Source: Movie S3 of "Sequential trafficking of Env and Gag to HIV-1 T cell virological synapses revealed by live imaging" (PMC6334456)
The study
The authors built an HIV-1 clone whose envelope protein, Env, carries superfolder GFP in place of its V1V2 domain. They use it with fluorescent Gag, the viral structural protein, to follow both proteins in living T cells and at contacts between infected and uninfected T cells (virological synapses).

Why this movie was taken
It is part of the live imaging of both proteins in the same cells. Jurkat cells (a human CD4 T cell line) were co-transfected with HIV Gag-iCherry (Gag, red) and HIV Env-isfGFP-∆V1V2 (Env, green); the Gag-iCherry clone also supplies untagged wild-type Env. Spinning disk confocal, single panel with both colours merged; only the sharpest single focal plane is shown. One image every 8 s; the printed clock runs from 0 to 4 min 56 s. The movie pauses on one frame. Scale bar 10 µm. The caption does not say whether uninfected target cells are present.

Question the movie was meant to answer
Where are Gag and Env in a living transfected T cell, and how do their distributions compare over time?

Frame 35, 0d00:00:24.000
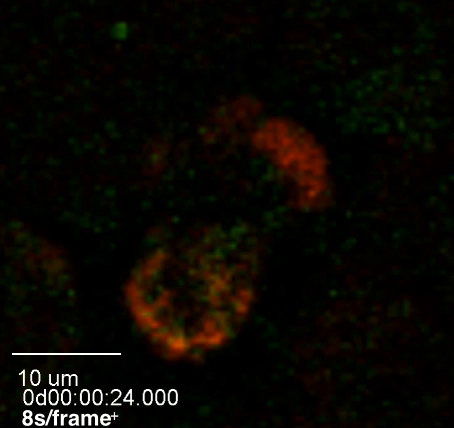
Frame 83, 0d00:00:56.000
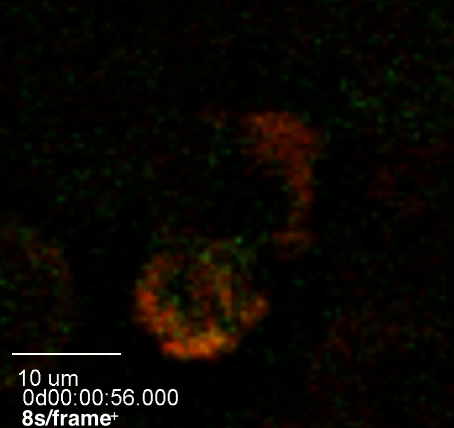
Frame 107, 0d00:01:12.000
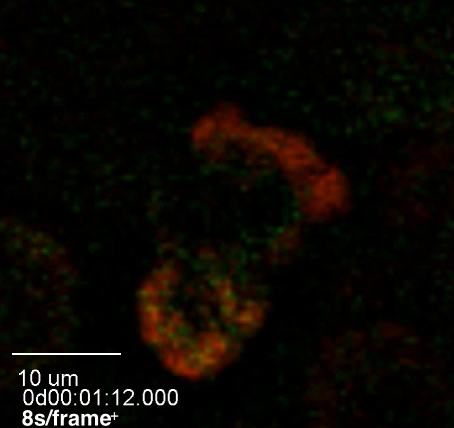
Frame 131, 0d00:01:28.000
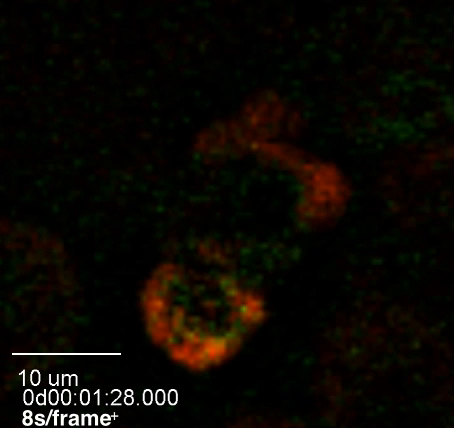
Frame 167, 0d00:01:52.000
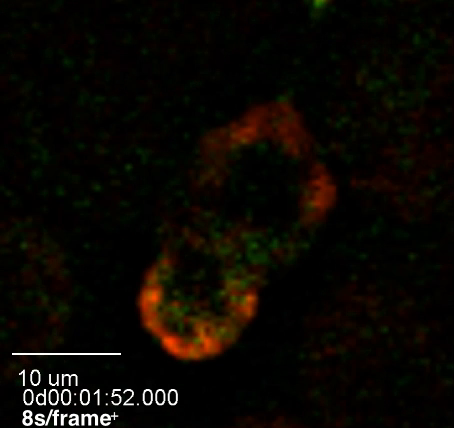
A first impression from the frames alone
Fresh bleb-like lobes fill with Gag within seconds and start without detectable Env. Seen: lobes advance at about 0.3-0.5 µm/s and fill evenly with Gag. Bright Gag moves between flanks in 8-16 s (152 s, 176 s, 264-296 s). In the paused single-channel views at 152 s, the outlined Gag crescent has almost no Env. At 192 s the new lobe lacks Env, while the older remnant, with similar Gag, keeps a trace. Known: a single HIV-1 bud takes minutes to assemble, and blebs fill first with cytosol. Inference: much of this Gag is unassembled and cytosolic, and bleb flow sorts it physically from organelle-held Env. Gag-rich, Env-free zones in motile T cells would then reflect cytoplasmic mechanics rather than a sorting decision at the membrane. Rolling, focus change and this cell's weak Env are the main alternatives.

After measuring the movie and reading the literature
Gag-filled, Env-poor lobes at one T cell's front
In the one HIV-expressing T cell filmed, front lobes gain the viral protein Gag between frames 8 seconds apart while the envelope protein stays near background, but whether this Gag floats in the cell fluid or sits on the membrane was not tested.

The tests that would decide the mechanism are missing: no cytosolic marker, membrane dye, bleaching, z-stack or mutant Gag is in these data. What follows rests on one cell in one movie; none of four other movies opened gives a clean repeat.

HIV Gag exists as a soluble pool and as a lattice on the inner plasma membrane; Env is a membrane protein often held in internal organelles. The first reader proposed that front lobes fill quickly with soluble Gag and leave Env behind.

The visible part partly stands. At the paused frame Env in the outlined Gag crescent is at background (5.2; patches 1.6-7.9), against 25.8 in the neighbouring ring at similar Gag. In merged frames, green in lobes is mostly leakage from the red colour map; after unmixing Env is low, but zero cannot be shown, because the answer depends on the coefficient. Lobes gain and lose area every 8 s, with a median advance of 0.13 µm/s; only 3 of 27 steps reach 0.3. New area has 0.84 of the Gag of old area. The Gag centroid shifts by 1.9-2.8 µm in single steps at 176 and 288 s.

Several measurements go against the reading. Across 28 steps new and old areas do not differ in Env (p=0.48), and at 192 s the right flank is not Env-free (6.1; background 95% about 5). Gag has no peak at the lobe edge in 12 of 12 profiles, but 4 dip inward and the lower ring looks much alike, so this does not tell membrane from cytoplasm. Upper-cell Gag varies up to 1.47-fold between frames, so it leaves the plane. In Movie S6 the lobe's Env/Gag (0.11) is close to adjacent cortex (0.15); in S7 the bleb sector's ratio is higher than other cortex.

Cytoplasm carrying diffuse Gag into protrusions, with Env left in perinuclear membranes, remains the simplest account (about 0.5), by analogy with cytoplasmic GFP flow into blebs. Obliquely cut membrane Gag is the main rival (0.3).

The source paper already states that Gag was at the leading edge of this crawling cell where very little Env was found. Earlier work places membrane Gag at the rear uropod. Left as new are rates and filling in one cell, and an untested idea. Fig. 7 of the source, with the same protein pair, was not opened.

Verdict: observation partly confirmed, core in the source, mechanism open, low-to-modest interest.

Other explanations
(a) Membrane-bound Gag on a folded or ruffling front cut obliquely. For: Gag enters and leaves the plane; Gag is membrane-rich in Fig. 3f. Against: no peak at the edge in 12 of 12 profiles, a weak test. About 0.3.
(b) Rolling or refocusing that reveals a stable Gag cap. For: sharpest-plane movie, up to 1.47-fold frame changes. Against: ring steady at 0.91-1.12-fold, uncorrelated steps, neck stays in place. This rules out shared focus drift but not rolling of the upper cell alone. About 0.15 as the main cause, likely a contributor.
(c) Env present but too dim. At equal Gag the ring gives 25.8 against 5.2; a low level is not excluded, and untagged Env is invisible. This can hold together with the others.
(d) A small fused cell (two dark holes joined by an Env-rich neck) rather than two cells. Not testable here; it would change the cell count, not the Gag/Env separation.
(e) Active sorting of Gag from Env at the membrane. Nothing in the movie requires or excludes it. About 0.05.

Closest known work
Nearest: PMC6334456 (source, passages read): same cell, Gag-rich and Env-poor leading edge. Left as new: the rates, filling and flank shifts in this one cell, and an untested mechanism.
PMC2965768 (passages read): in polarized T cells membrane Gag is at the rear uropod, where it colocalizes with Env and persists for almost 30 min; leading edges lack membrane-associated Gag. Here Gag is at the front and shifts within seconds. My word search of that paper found no statement on cytosolic Gag at the front.
PMC6391022 (passages read): cytoplasmic GFP flows into expanding blebs of zebrafish germ cells; no virus.
Abstracts only: PMC3989058 and PMC7817837 (blebs), PMC2766258 (single-virion assembly), PMC4690882 (small syncytia), PMC8781834 and PMC8471404 (Env at synapses).

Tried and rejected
Merged green as Env in lobes: mostly colour leakage, about 0.19 of red. Env rising with lobe age: no difference over 28 steps, p=0.48. Typical speed 0.3-0.5 µm/s: only 3 of 27 steps reach 0.3. Shared focus drift as the whole cause: ring steady. S7 bleb as Env-poor: ratio goes the other way. S6 edge-to-inside Gag values: the drawn outline contaminates some samples, so I do not use my earlier figure of 174 against 125; the less affected profile gives 160 at the edge against 125-142 inside. Edge profile as proof of cytoplasmic Gag: too weak, as the ring behaves alike. Repeated frames: only 38 real time points counted.

